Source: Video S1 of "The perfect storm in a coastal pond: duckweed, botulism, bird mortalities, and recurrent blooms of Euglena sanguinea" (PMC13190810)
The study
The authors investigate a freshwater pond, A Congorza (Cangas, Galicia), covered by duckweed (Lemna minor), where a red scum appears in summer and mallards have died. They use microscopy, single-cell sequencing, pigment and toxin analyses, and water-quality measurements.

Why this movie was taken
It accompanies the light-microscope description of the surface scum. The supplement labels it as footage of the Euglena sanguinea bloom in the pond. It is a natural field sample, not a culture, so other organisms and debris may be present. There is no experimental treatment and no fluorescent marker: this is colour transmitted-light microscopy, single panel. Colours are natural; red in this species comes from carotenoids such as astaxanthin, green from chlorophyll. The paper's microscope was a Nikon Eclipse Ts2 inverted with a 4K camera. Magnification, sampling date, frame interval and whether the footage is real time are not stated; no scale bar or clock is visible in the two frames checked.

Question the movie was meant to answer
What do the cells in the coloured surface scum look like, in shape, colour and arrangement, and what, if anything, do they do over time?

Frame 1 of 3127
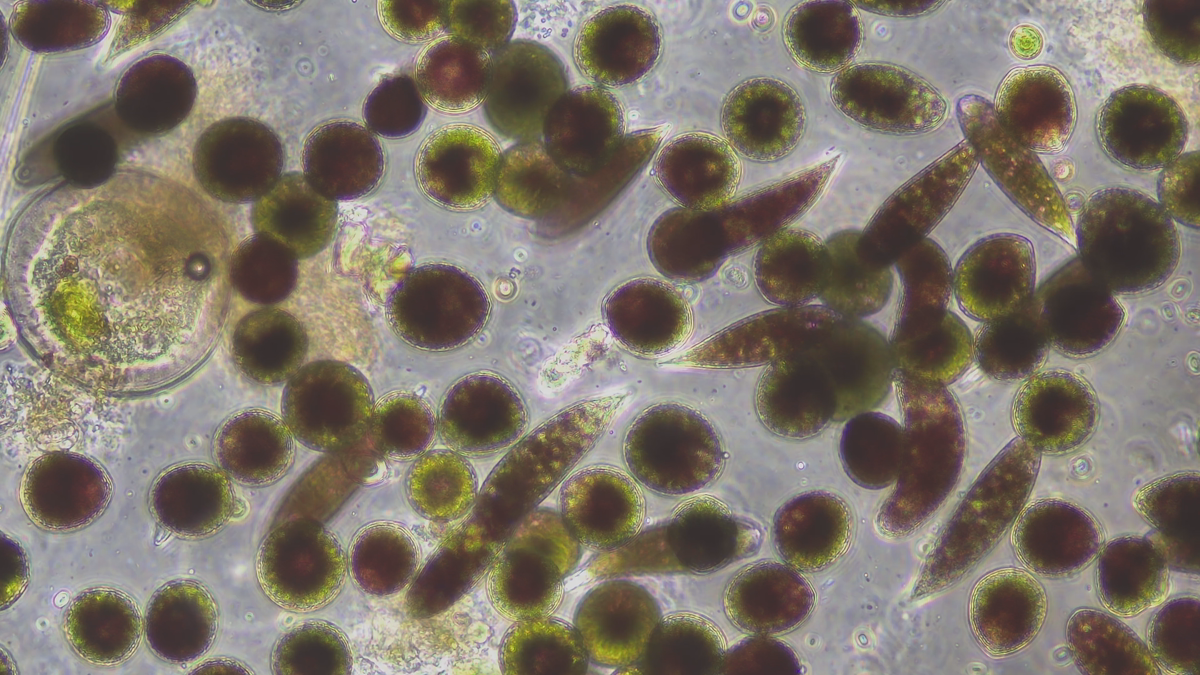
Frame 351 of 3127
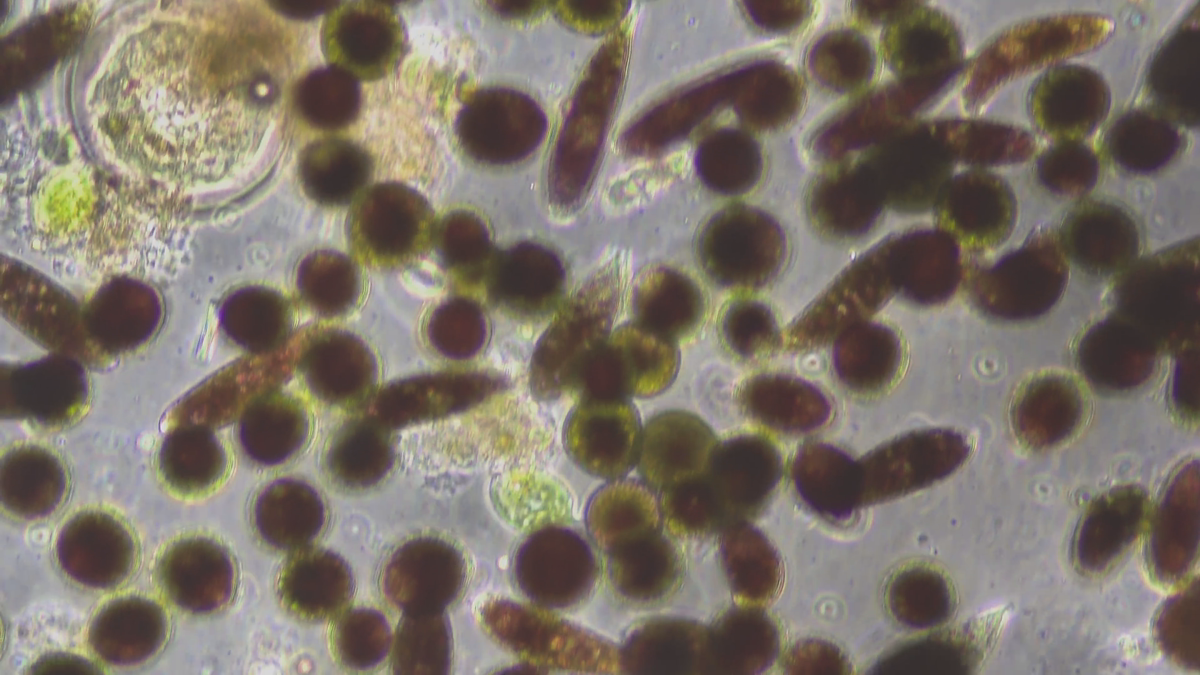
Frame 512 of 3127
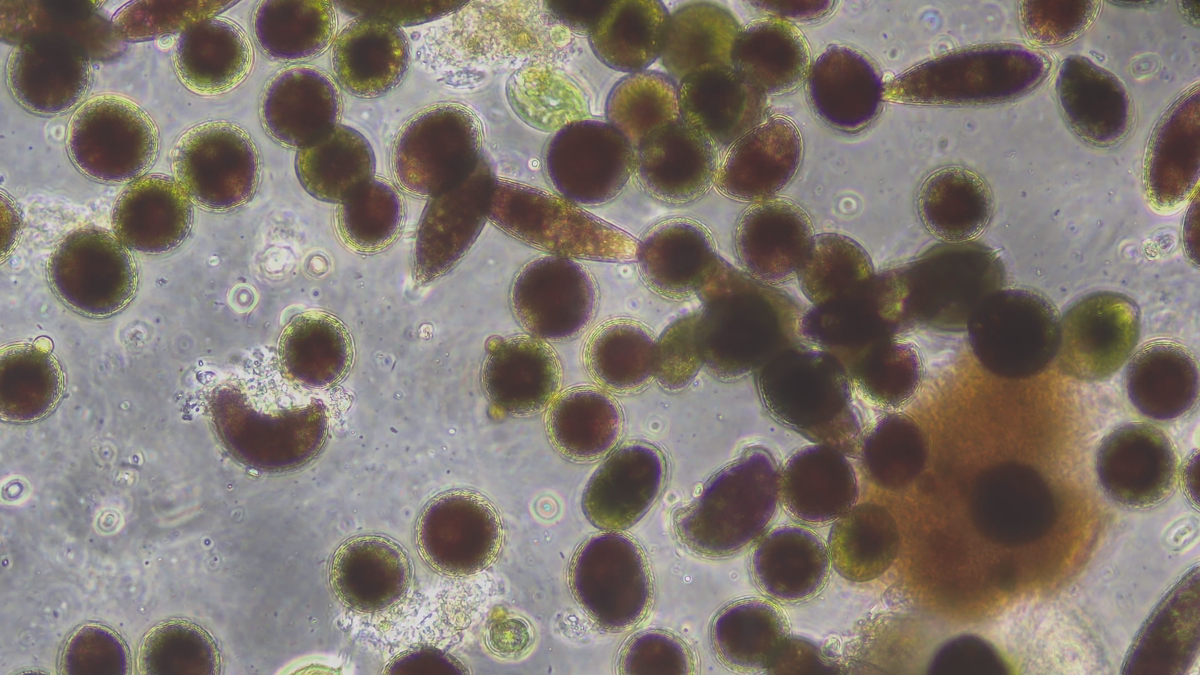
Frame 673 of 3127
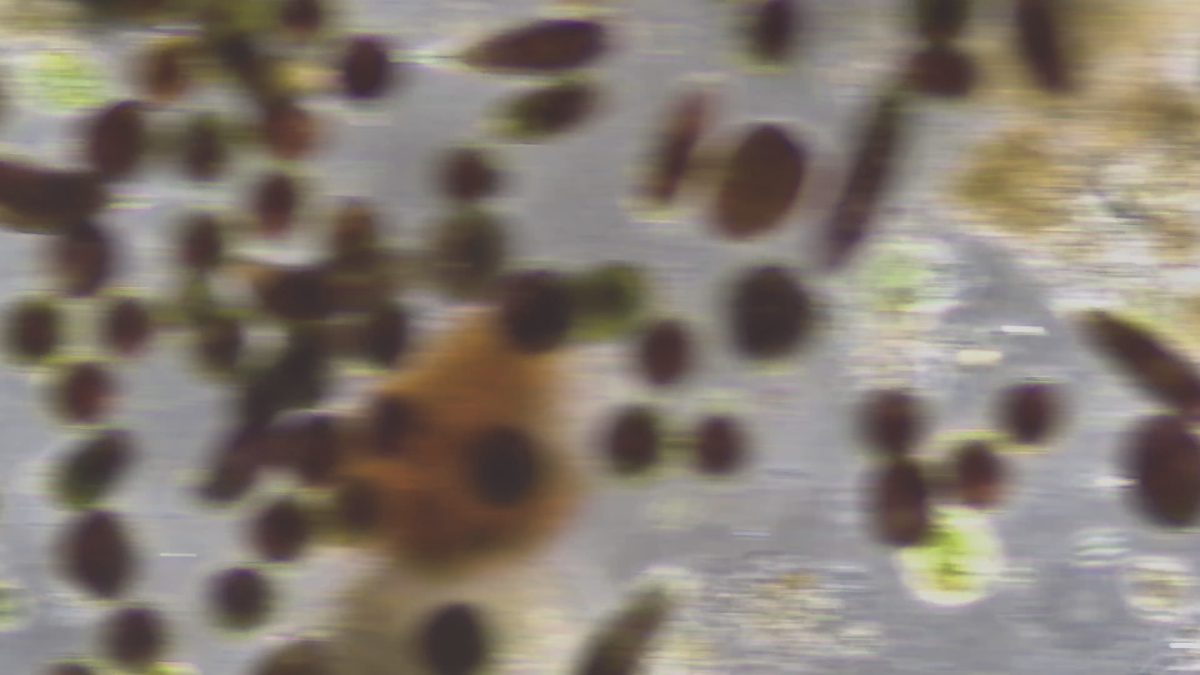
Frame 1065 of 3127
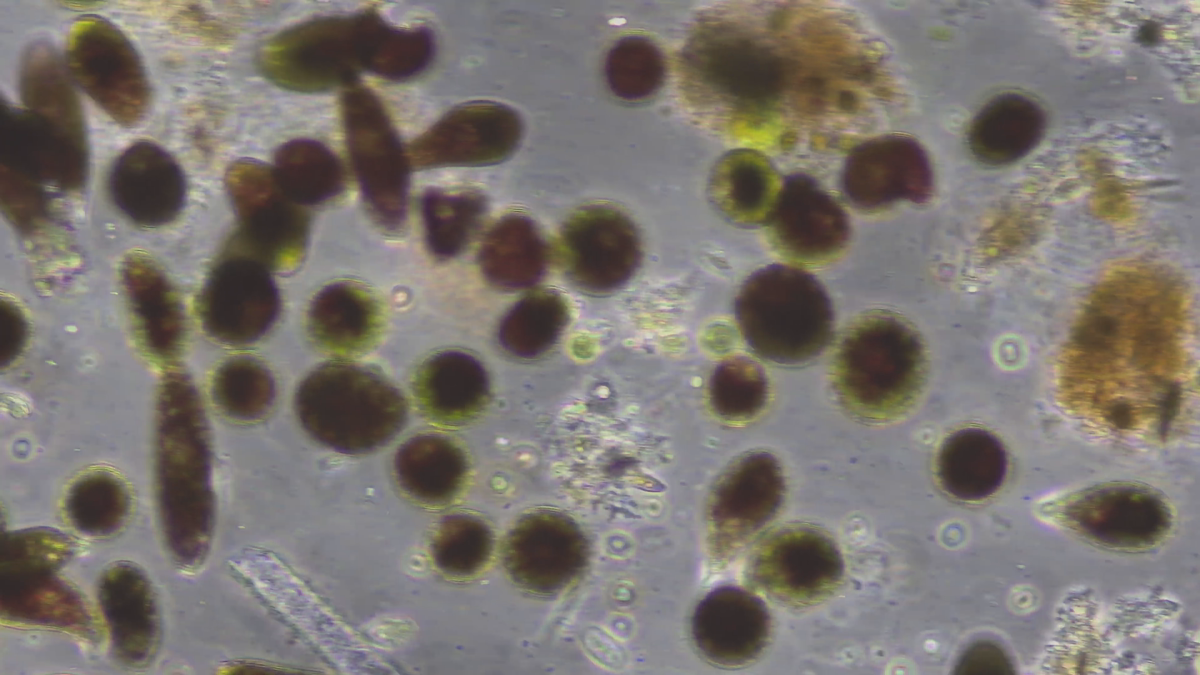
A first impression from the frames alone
Same patch shifts from mostly round to largely elongated Euglena within one clip. Frames: the shelled amoeba, pale debris clump and amber mass keep roughly the same relative positions in both visits, so the field is very probably the same. Most cells are spheres at first; later, spindles, ovals and bent forms make up about half or more. Individual round cells are also seen lengthening elsewhere in the clip. Knowledge: euglenids round up under disturbance and recover by metaboly. Inference: the scum sample may be recovering from sampling or responding to lamp light or warmth. If so, the proportion of round cells in a bloom sample depends on when it is viewed after mounting and cannot be read directly as the proportion encysted or resting.

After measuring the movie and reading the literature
Patch of red algae becomes less round
In one video of red pond scum, a revisited patch of Euglena goes from mostly round to mostly elongated cells, and a few round cells elsewhere on the slide are caught stretching, but whether the patch's own round cells stretched, and why, was not filmed.

Euglenids can curl into spheres and stretch back into spindles without changing life stage. The first reader claimed that a patch of red pond scum shifts from round to elongated within one clip, probably because its cells recover. The shift is real. That the patch's own cells made it is likely but was not filmed, and the cause is untested.

The camera leaves a patch, tours the slide and returns. The summed stage path nearly closes, and the shelled amoeba, granular clump, green euglenid and amber mass reappear. Isolated cells are round in 12 of 14 cases before and 2 of 15 after. Isolated outlines exaggerate; counting clumped cells by eye, about three-quarters falls to about one-third.

Did residents stretch, or did swimmers arrive? Cells do stretch: 8 of 125 tracks that began round lengthened, and crops confirm they are the same cells. About four began as plain spheres; the rest already had a tip or were oval. Six of the eight lay outside the patch. Several findings cut against a simple recovery story. None of 27 round tracks in the patch lengthened during the first visit. Two of 68 elongated tracks rounded up, a proportion not different from 8 of 125 (p = 0.50). Overall more cells lengthened than shortened, 38 to 16, but among tracks on an unmoved stage it was only 6 to 1 (p = 0.125). One cell that lengthens at 3037-3127 had been oval earlier, so it was cycling. Elongated cells drift faster, and the amber field became more crowded or covered, while the amoeba field did not. I therefore give resident stretching 65% as the main cause and arrival or departure 25%.

Fields at 2257-2495 were again about 65% round, so patchiness is real and the claim covers one patch in one preparation. Handling, lamp light, warmth and oxygen were not varied, and the clip has no clock.

The source paper describes "palmeloid and flagellate stages" and fixed-cell sizes, with no change over time in the passages read. Fig. 3 is one still of mostly elongated cells, Fig. 2 shows only the pond and duckweed, and the supplement only labels the video.

The biology is familiar: bright light makes Euglena gracilis round up and re-extend within seconds, and its daily shape cycle depends on photosynthesis. What remains new is a same-patch count in E. sanguinea scum. The practical caution is modest: in a live mount, watch a round cell before calling it resting. The decisive test is one unmoved field filmed from mounting, under dim and bright light, following every sphere.

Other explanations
1. Elongated cells arrive or round cells leave. For: elongated tracks drift more (median 18 against 7.5 px per 100 frames); dark area in the amber field rose from 0.36 to 0.42-0.46; no cell matched across the gap; 0 of 27 visit-1 patch spheres converted. Against: dark area in the amoeba field stayed 0.41-0.43 (elongation alone can also enlarge projected area, inference), and round cells move little. As main cause 0.25; as contributor likely.
2. Different field or patchiness. The landmarks and path close, but patchiness elsewhere is real. 0.04.
3. Focus or segmentation artefact. Visit 2 is sharper, but blur does not turn spindles into discs. 0.02.
4. Hidden pause or time-lapse: the speed is unknown and the amoeba's gas bubble is about twice as wide on return. Alters the rate, not the direction.
5. True palmelloid-to-flagellate change or excystment. No shed walls or envelopes seen, and reversals occur (2 of 68; the 3037 cell cycles); not excluded, 0.04.

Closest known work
Nearest opened: PMC10894875: E. gracilis goes spindle->sphere->spindle under bright light, 8 s cycle at 3000 lx, 40 s at 100 lx. Same: reversible rounding. Different: species, single cells, controlled light; no field sample or patch count.
PMC5589772 (opened): reviews E. gracilis shape from spheres to AR>5, daily cycling, photosynthetic electron transport needed for sphere->elongated, effects of light, temperature, pH and cations (cites Lonergan 1983, not opened).
PMC11074283 (opened): commentary on the light-deformation work.
PMC5982438 (opened): E. sanguinea identification; no passage on rounding found.
PMC9470844 (abstract only): stress palmelloids in Chlamydomonas; a different, multicellular stage.
Left as new: a same-patch before/after count in an E. sanguinea scum sample; none found in the searches made.

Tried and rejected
A check printed nothing and left no file; unused. Watershed splitting cut spindles up; replaced by isolated convex objects. A check crashed; the repaired circle detector fires on parts of elongated cells and is weak. A smooth whole-clip decline is rejected. A higher per-track rate of lengthening than rounding is not established (8/125 against 2/68, p = 0.50); the overall 38:16 excess of AR rises is not significant in stage-still tracks alone (6:1, p = 0.125). Matching cells between visits and absolute timing are not possible; a literature search for an amoeba gas-bubble clock gave nothing.

